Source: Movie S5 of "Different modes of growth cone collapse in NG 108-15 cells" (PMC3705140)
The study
The authors film growth cones, the motile tips of growing neurites, in cultured NG108-15 neuroblastoma hybrid cells, and follow how actin filaments and microtubules behave as growth cones change shape and position. No guidance cue gradient or drug treatment is described for these recordings.

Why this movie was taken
It shows both filament systems together in one living growth cone. Cells were transiently co-transfected with mCherry-LifeAct (red, labels F-actin) and EMTB-3XGFP (green, labels microtubules). In the paper's terms, filopodia are finger-like extensions filled with actin bundles, the lamellipodium is the flat actin meshwork between them, and the central domain is where microtubules splay out from the neurite. Single panel, two-colour overlay, laser scanning confocal microscope, 63x oil objective. The printed clock (h:min:s) runs from 00:00:00 to 00:05:55, about 5 s per frame judging by the frame count. Scale bar 10 µm.

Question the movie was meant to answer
How do the actin structures and the microtubules of this growth cone change over about six minutes, and does the growth cone keep its position, size and shape?

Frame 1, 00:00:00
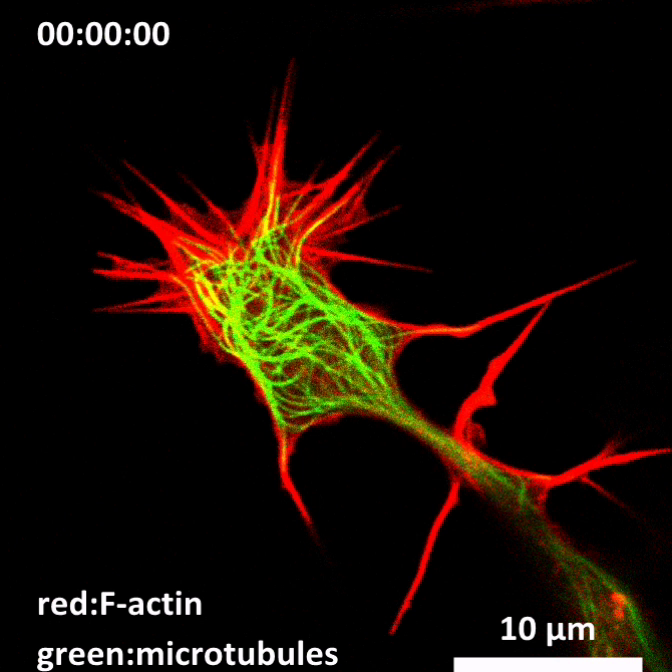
This growth cone, the motile tip of an NG108-15 neurite, advances or holds its place through two coupled polymer systems. In growth cones generally, actin assembles at the leading edge and flows rearward, driven by polymerisation and myosin II; adhesion to the substrate resists that flow and turns assembly into protrusion. Microtubules grow and shrink from the neurite into the centre, where actin flow tends to hold most of them back, while a few explore along filopodial bundles. LifeAct and EMTB report both polymers at once, so the movie can test whether a growth cone keeps its position and form while its filaments rearrange.

At the start, the cone is well spread and polarised. LifeAct-labelled filopodia, several micrometres long, fan out from the distal end with thin lamellipodial veils between them. Longer actin-rich processes leave the rear corners and the neurite shaft, probably filopodia or retraction fibres still attached to the substrate. Microtubules leave the narrow neck as a tight bundle and splay into a dense central mesh; many curve or loop, as expected if they bend against an actin barrier. A few already run straight into the bases of distal filopodia, overlapping actin bundles that may guide them. One frame cannot show whether any of this is moving.

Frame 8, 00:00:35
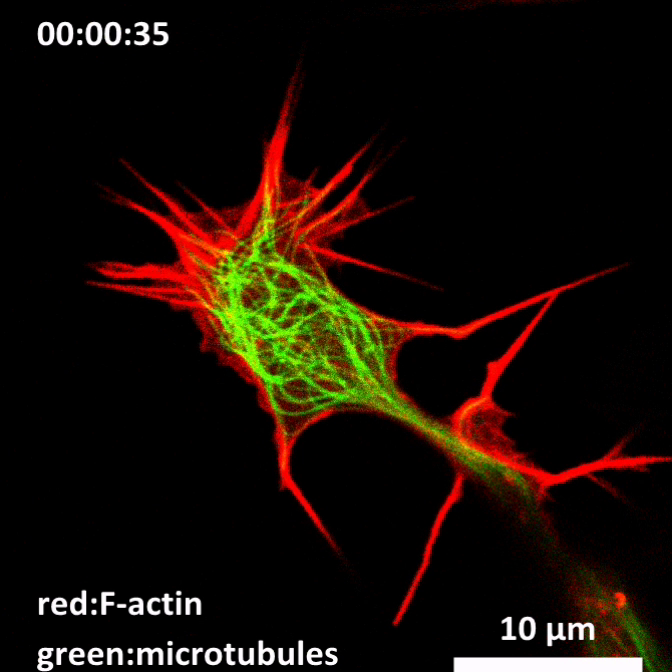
The microtubules draw back a little from the actin-rich periphery while the growth cone holds its place. Along the distal flank, the edge of the EMTB mesh withdraws by about 1 µm, mostly in the first 20 s, and central microtubules curve into a rounder loop. The loss of EMTB over the filopodial roots looks larger than it is, because the whole mesh fades by about a third, as expected from bleaching. Retrograde actin flow could sweep microtubules inward, but depolymerisation would also clear the roots, and these frames cannot separate the two. Several microtubules still reach the roots and the largest distal filopodium, so the retreat is selective. At the neurite shaft the opposite happens: within 20 s a microtubule enters the base of the branched process and follows its curve for over 1 µm.

Actin remodels locally. Filopodia mostly keep their reach but sweep sideways, and the prongs of the largest draw together, probably by bundling. Veil between the filopodia changes little, whereas a ruffled sheet grows from the shaft beside that same branch, probably by branched actin assembly, showing that protrusion is not confined to the tip. The deeper shaft dims in both labels, probably through a small focus shift.

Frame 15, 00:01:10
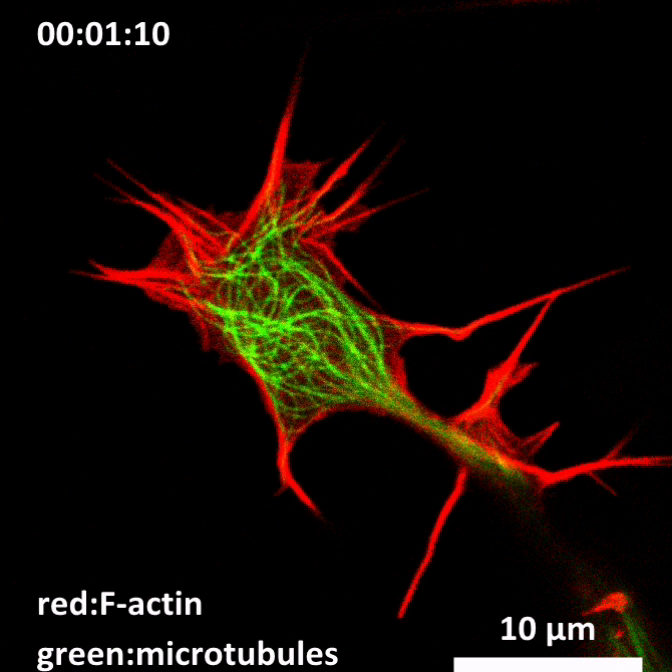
The growth cone keeps its footing while actin redistributes between filopodia and the veils joining them. The body, neck and branched rear process stay put, probably held by adhesions. One side filopodium pivots about its root toward the neurite, swinging its tip over 3 µm in a steady sweep, so its tip is probably unattached. It also shortens, as expected if tip assembly falls behind rearward flow, though tilting out of focus could contribute. The visible part of the rear process opposite loses roughly 2 µm from its free end, by shortening or by tilting out of the focal plane.

Elsewhere actin protrudes: veil advances beside the largest distal filopodium and fills in between the filopodial clusters on the distal flank. The shaft ruffle changes from a rounded sheet into a pointed protrusion, while actin also spreads along the neighbouring branch.

Microtubules rearrange into a more open mesh and regain much of the reach they had lost along the distal flank. Most of those previously aligned with the largest filopodium now run beside its root toward the new veil, suggesting that their coupling to that bundle is temporary. In the shaft branch, the microtubule advances by about another micrometre just as actin spreads around it.

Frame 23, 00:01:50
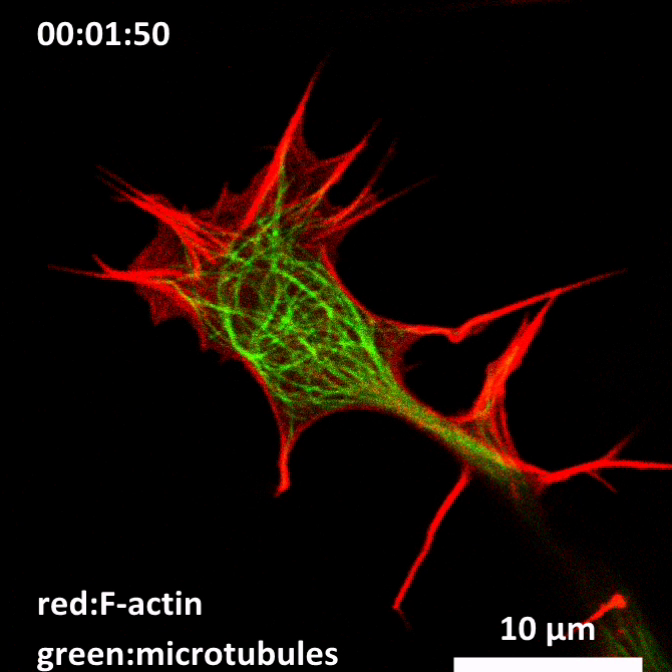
The growth cone is exchanging free filopodia for continuous veil and margin while its body stays anchored. Lamellipodial actin fills the gap between the largest distal filopodium and its neighbour, leaving a concave edge strung between the two, and also spreads on that filopodium's other side. The bundles probably act as struts for branched actin assembly.

The pivoting side filopodium folds against the body within about 15 s and becomes part of an actin-rich margin. At the neurite shaft, the pointed protrusion swings upright and merges with the neighbouring branch, which thickens; lateral zippering by crosslinkers or myosin could explain both. The opposite rear process disappears down to its elbow, mostly early, by shortening or tilting, while one lateral filopodium lengthens by about 1 µm, so filopodia are regulated individually.

Central microtubules bow into large loops, probably bent under compression, while others advance. One runs up beside the largest filopodium and overlaps its bundle again, supporting intermittent coupling, and others reach about 1 µm further into the bundles of the other distal cluster. The microtubules in the thickening shaft branch also extend, to about 4 µm from its base, so microtubules and actin advance there together.

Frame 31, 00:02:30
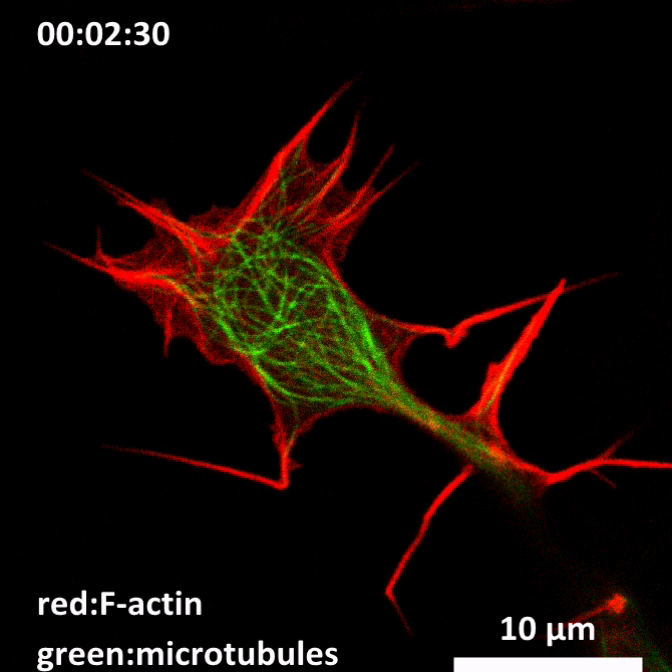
Microtubules are entering the actin-rich margin while the growth cone body stays anchored. EMTB filaments first run up alongside the largest distal filopodium, then fan into the veil beside it, so lamellipodial actin here is not a complete barrier. Others creep further along the bundles of the opposite distal cluster. In the shaft branch, whose actin strands have now zippered into a compact bundle, the microtubules already inside extend roughly another micrometre, and the branch tip begins to push past the process it had been crossing.

The lamellipodium trades territory: it recedes on the other side of the largest filopodium but bulges along the lateral flank, where a spike about 2 µm long forms. The largest filopodium and its neighbour bend so that their tips converge, probably under lateral tension.

At the rear corner, a thin actin process roughly 10 µm long appears within 5 s, swings about its elbow, then settles. This is far too fast for filopodial polymerisation, so an existing process probably swung back into focus, perhaps the same one that had faded from that elbow. In other cells, filopodia rotate and sweep about their anchor in three dimensions (PMC8960877), which would look like this in one focal plane.

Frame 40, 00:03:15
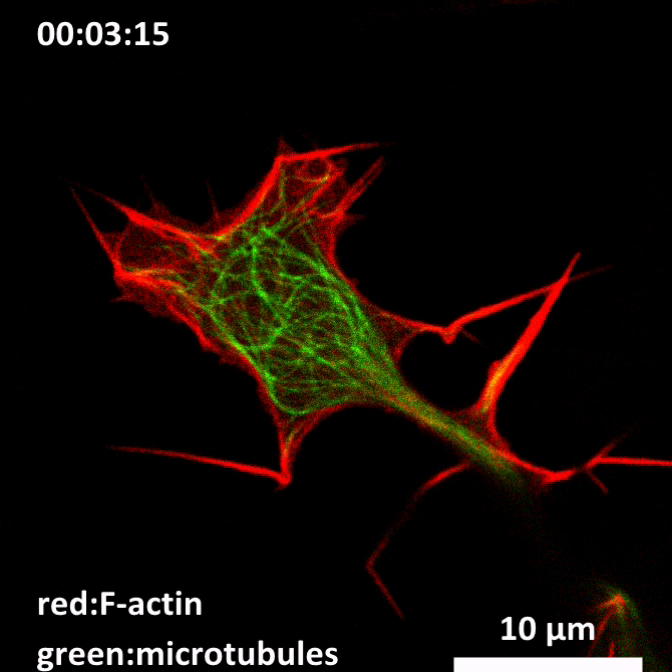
The distal filopodia are folding over while their bases stay anchored, changing the growth cone's outline without displacing its body. The largest keeps its root but kinks about midway, where veil meets the bundle; its outer 5–6 µm swings steadily toward its neighbour, carrying the tip over 3 µm. The outermost filopodium of the other distal cluster also kinks, and its tip swings inward. Both outer segments roughly keep their length, so this is bending rather than disassembly. In rat hippocampal growth cones, filopodia bend where fascin-linked actin meets more flexible cofilin-decorated actin (PMC9068697); a similar weak point, with tension from the adjoining veil, could act here.

Lamellipodium fills more of the gap between the filopodia in each pair, while the lateral spike folds into a receding margin. Thin new filopodia sprout from the edge between the clusters.

The microtubule territory spreads outward: filaments reach the far corner of the distal veil and curve beneath its edge, as if deflected there, and others run further along the other cluster's bundles. The central loop gives way to an angular mesh. In the shaft branch, microtubules extend to about 6 µm by 00:03:00, then fall back by over 2 µm within 15 s, yet the actin tip gains about 1.5 µm, so the two are not locked together.

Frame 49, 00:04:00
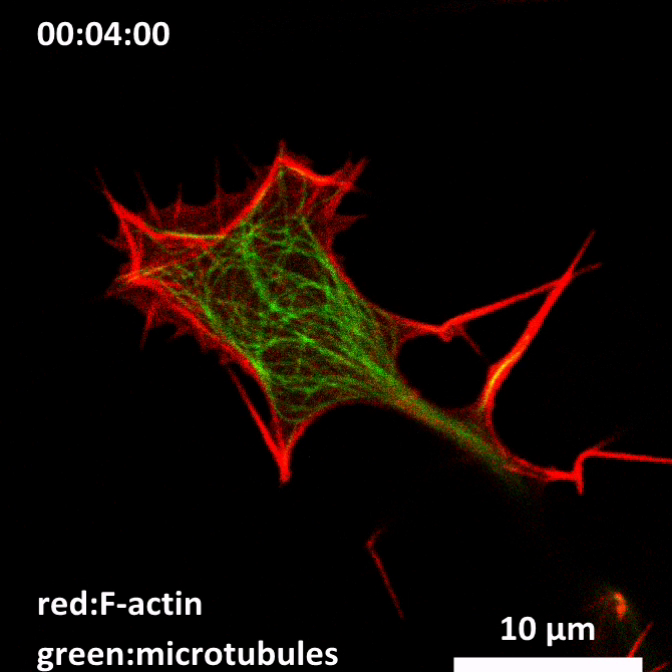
The growth cone is converting its folded distal filopodia into an actin-rich border while its body stays anchored. In both distal pairs, the kinked outer segments sweep inward until they meet their neighbours, closing each gap with a bundled edge; crosslinking or myosin pulling probably makes them join. Beyond the old bundles, lamellipodium pushes out between the clusters and along the lateral flank, and both margins sprout fine, spaced filopodia, so assembly continues as older filopodia are absorbed.

The rear process holds still for about 15 s, then swings sharply about its fixed elbow toward the body. Its base is evidently attached and its tip free; its apparent shortening may be tilting. The faint process below the shaft loses its inner signal while its outer part stays in place, suggesting defocus.

Microtubules fill the cone out to the new border. The arch under the distal veil's edge fades by about 00:03:30 but is back by 00:03:45, curving beneath the apex, and a conspicuous bundle now runs along the actin border of the other cluster while others reach its corner. Since 00:00:35 the EMTB mesh has gained about a quarter in area, so the same folding that pulls actin in leaves microtubules more widely spread. The shaft branch gains about 1 µm more.

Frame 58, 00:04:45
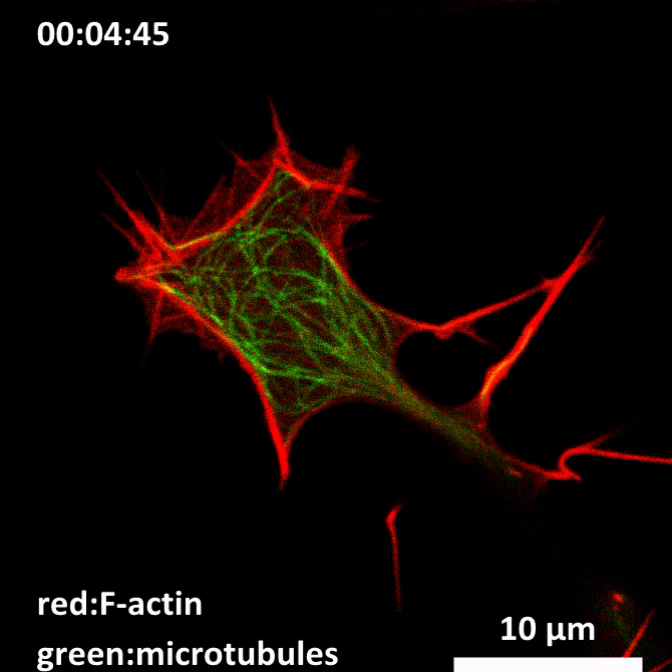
The growth cone is compacting its older actin bundles into a contractile-looking border while building new protrusions beyond it. In one distal cluster, the kink in the outer bundle moves about 3 µm inward and the gap between the paired bundles collapses into a dense actin wedge. Myosin pulling or rearward flow with crosslinking could do this. The arc joining the two clusters smooths, as expected under tension, yet veil persists outside it and one spike at the other cluster's apex lengthens by roughly 2 µm in 45 s, a rate compatible with tip polymerisation.

The rear process completes its swing and merges with the body flank within about 30 s, so it has been absorbed into the margin rather than disassembled.

Microtubules that ran straight up the shaft-branch flank now curve into a broad arch inside the distal veil, probably deflected or swept back by actin. A few still reach the apex, and a bundle still follows the inter-cluster arc. The mesh no longer gains area, as if the new border had become its limit. The neck stays put.

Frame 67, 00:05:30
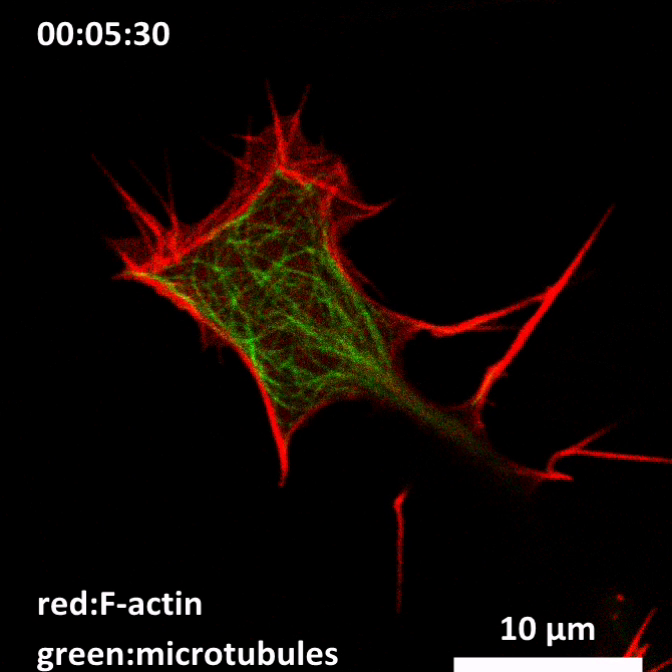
The growth cone is redistributing protrusion around its edge while its body and neck stay put. On the flank opposite the shaft branch, the veil below the compacted actin wedge retracts by 2–3 µm, mostly within the first 25 s, leaving a smooth bundled margin; assembly there probably fell behind rearward flow or contraction. Meanwhile lamellipodium thickens around the apex, where a second spike appears and the first gains under 1 µm. On the shaft-branch side, veil engulfs a hooked filopodium while two smaller spikes converge into one, probably by crosslinking. The arc loses its kink and runs nearly straight into the wedge, consistent with tension.

The microtubule arch persists for about 35 s, then gives way to a finer mesh with straighter filaments along the shaft-branch flank. EMTB borders the arc but barely enters the new veil, with one exception: around 00:05:05–00:05:15 a microtubule crosses the apex and probes about 1.5 µm into the first spike before drawing back. The border is therefore probably a partial barrier. In the shaft branch, the microtubules shorten from their tip by about 3 µm in 30 s, near 6 µm/min, while their base stays bright, so they shrink or withdraw rather than lose focus. The branch's actin tip keeps advancing.

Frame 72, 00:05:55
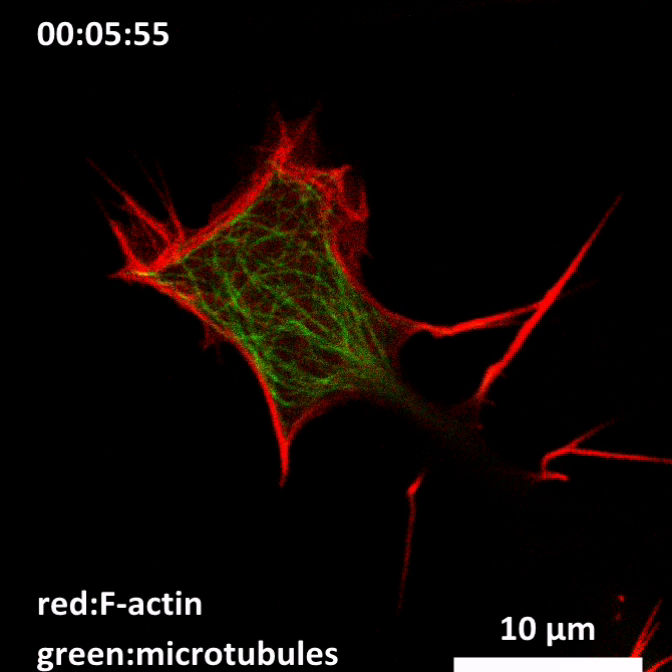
The growth cone ends the movie still protruding on its shaft-branch flank, with its body in place. There the hooked spike folds into a looped margin while fresh veil spreads below it within about 15 s, probably by branched actin assembly. At the opposite corner, a veil's edge condenses into an upright spike. LifeAct signal rises slightly along the inter-cluster arc, as expected if actin is being gathered into it. The apical spikes hold their length until about 00:05:40, then lose over 1 µm within 10 s as they and the surrounding veil blur and dim; this abrupt fading suggests the apex tilting out of focus at least as much as true retraction.

Microtubules keep reshuffling behind the arc and still reach the corner, but hardly enter the new veil, so it remains actin-dominated. Shaft actin and microtubules fade together, suggesting defocus rather than disassembly, and this also dims what is left of the microtubules in the branch base.

Over six minutes, the growth cone therefore keeps its position and main body, while its outline and filament arrangement change continually. Stability here probably reflects persistent adhesion alongside locally unbalanced actin turnover, not static filaments.

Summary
This growth cone holds its place while both filament systems rearrange. In growth cones generally, actin assembles at the edge, flows rearward and is resisted by adhesion, while microtubules enter from the neurite and are held back or guided by actin. Flow, forces and adhesions were not measured here.

At 00:00:00, filopodia radiate from the distal end around a looping microtubule mesh, with some microtubules in filopodial roots. The mesh draws back about 1 µm by 00:00:35, then spreads: microtubules re-enter filopodial roots and the distal veil (00:01:50–00:03:15) and fill the cone out to its edge by 00:04:00. Meanwhile side and distal filopodia fold and veil fills between them. By 00:04:45 the folded bundles have become a continuous border, probably through crosslinking and myosin tension, with new veil and spikes outside it. At 00:05:55 microtubules follow this border but hardly enter the new veil. Local imbalance between protrusion and retraction thus reshapes the margin around a body that is probably anchored.

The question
The movie answers this partly: clearly for actin, position and outline, less so for microtubules. Body and neck keep their position throughout (compare 00:00:00 and 00:05:55), and the cone's area without filopodia stays within about 10%. Overall reach falls as long distal filopodia are lost, and shape changes from a radiating fan to an angular body with concave, actin-rich edges (00:03:15, 00:04:45). Filopodia fold, merge and are replaced, while veils advance and retreat. The microtubule mesh, once fading is allowed for, shrinks by about a tenth in the first 35 s, then expands by about a quarter by 00:04:00 and stays near that size. Inside it, 5 s sampling of a dense mesh in one focal plane cannot separate growth, shrinkage and sliding. EMTB signal falls to about 30% of its start, mostly as expected from bleaching, so fading alone is not loss of microtubules. This is one cell.

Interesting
1. Folded filopodia become the border (00:03:15–00:04:45). The cone may recycle old bundles into contractile arcs instead of dismantling them. I am confident of the folding, but contraction is a guess; the kinks could instead mark flexible, cofilin-decorated actin, as in rat hippocampal filopodia (PMC9068697). Tests: labelled myosin II and cofilin, blebbistatin, or laser-cutting an arc and measuring recoil.

2. Microtubules enter the shaft branch by 00:00:20, over two minutes before its tip visibly advances, and reach about 6 µm from its base by 00:03:00. From about 00:02:25 the actin tip extends roughly 5 µm, near 1.5 µm/min. It keeps advancing after 00:04:40, when the microtubules shorten by about 3 µm in 30 s. Microtubules may help start a side protrusion without being needed to keep it growing. I am confident of the order of events, unsure of any causal role, and tilting could contribute to the extension. Tests: z-stacks, EB3 comets, low-dose nocodazole.

3. Microtubules enter the early distal veil (00:03:15) but hardly enter veil outside the finished border (00:05:55), though they run along it; one briefly crosses the apex into a spike near 00:05:10. The border may both guide and partly block them. I am moderately sure of the pattern, but the late veil may simply be too young. Tests: longer imaging with EB3, or local severing of the border.

